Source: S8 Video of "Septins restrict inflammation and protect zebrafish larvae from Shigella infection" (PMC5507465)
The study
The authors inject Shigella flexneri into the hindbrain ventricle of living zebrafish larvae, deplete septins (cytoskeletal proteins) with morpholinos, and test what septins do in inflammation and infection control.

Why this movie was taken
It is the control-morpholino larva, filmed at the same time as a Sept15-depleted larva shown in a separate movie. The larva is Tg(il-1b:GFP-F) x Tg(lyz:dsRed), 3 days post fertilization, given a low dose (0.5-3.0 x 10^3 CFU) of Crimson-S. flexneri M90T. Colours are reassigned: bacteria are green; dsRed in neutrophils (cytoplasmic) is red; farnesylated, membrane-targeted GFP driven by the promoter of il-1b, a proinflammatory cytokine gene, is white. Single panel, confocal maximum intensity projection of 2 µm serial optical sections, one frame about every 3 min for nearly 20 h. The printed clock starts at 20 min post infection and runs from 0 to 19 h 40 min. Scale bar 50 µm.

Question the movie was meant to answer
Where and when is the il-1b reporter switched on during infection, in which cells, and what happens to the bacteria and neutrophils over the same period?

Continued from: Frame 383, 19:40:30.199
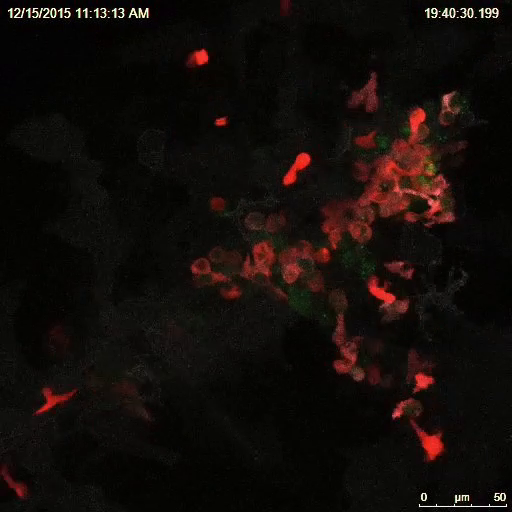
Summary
The larva meets *Shigella* in its hindbrain ventricle with an innate response in which neutrophils gather, engage and contain bacteria while a few other cells activate il-1b. At clock 0, 20 min post infection, bacteria were abundant, about three neutrophils were in view and no dsRed-negative cell showed reporter. By 02:28 roughly 50 neutrophils had arrived, probably guided by bacterial and host attractants. By 04:26 many packed the focus with mixed dsRed and Crimson signal, consistent with uptake, and exposed Crimson area had fallen by over 90%. Killing is likely, but masking and bleaching prevent measuring it.

Motile, reporter-positive cells without obvious dsRed, probably macrophages, appeared from about 03:02–03:21. From about 06:05 to 07:25 the core gradually loosened, the infiltrate thinned by about 08:15, and by 09:53 neutrophils had regrouped into clusters. From about 10:42 the smaller bacterial patch held the densest one. Meanwhile stationary polygonal, probably epithelial cells gained faint reporter. Bright neutrophils kept arriving or patrolling, and at 19:40 residual Crimson signal persisted without widespread regrowth: containment, but incomplete clearance.

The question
The movie answers this partly. Detectable il-1b reporter begins around clock 03:02–03:21, about 3 h 20 min to 3 h 40 min post infection and after neutrophil influx, at the margin of the infection. Its clearest cells are scattered, motile and dsRed-negative (04:47, 05:21, 09:53, 19:40), probably macrophages, but no marker confirms this. A second, weaker and later source is a few stationary polygonal cells, outlined from about 07:25–09:30 to the end; zebrafish epidermis can express il-1b after injury (PMC5360449). Induction in neutrophils is not shown: they were pale from the first frame, and their pale signal relative to dsRed then fell (median ratio about 0.44 to 0.3). In the Sept15-depleted larva filmed alongside, the same measure finds occasional dsRed-positive cells at up to 0.86, so strong induction would have been seen. GFP maturation delays the readout, and the reporter does not show IL-1β release. Neutrophil influx and the early fall in exposed bacteria are clear from 00:00 to 04:47; bacterial killing is not. One control larva cannot show what septins do.

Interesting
1. Neutrophils with dsRed rims and Crimson-tinged centres persist, one near the same site for about two hours. They may hold *Shigella* in large vacuoles that delay killing or shelter survivors. Persistence: fairly sure; vacuole identity: moderate. Test with phagosome and acidification markers, a bacterial viability reporter and electron microscopy.

2. Stationary polygonal cells, roughly 17–29 µm across, switch on membrane reporter hours after the motile cells, one of them well away from the bacteria. Epithelium may answer diffusible signals, such as IL-1β from phagocytes, rather than bacterial contact. Late appearance: fairly sure; epithelial identity: moderate; cause: a guess. Test with an epithelial marker, macrophage depletion and IL-1 receptor blockade.

3. Neutrophils visit the smaller patch briefly before about 05:25 but form a lasting cluster there after 10:42. Persistent bacteria or dying cells may sustain local attraction or adhesion. The switch is clear, its cause a guess. Test by tracking cells in three dimensions with a death reporter and by blocking LTB4 or Cxcr2 signalling.

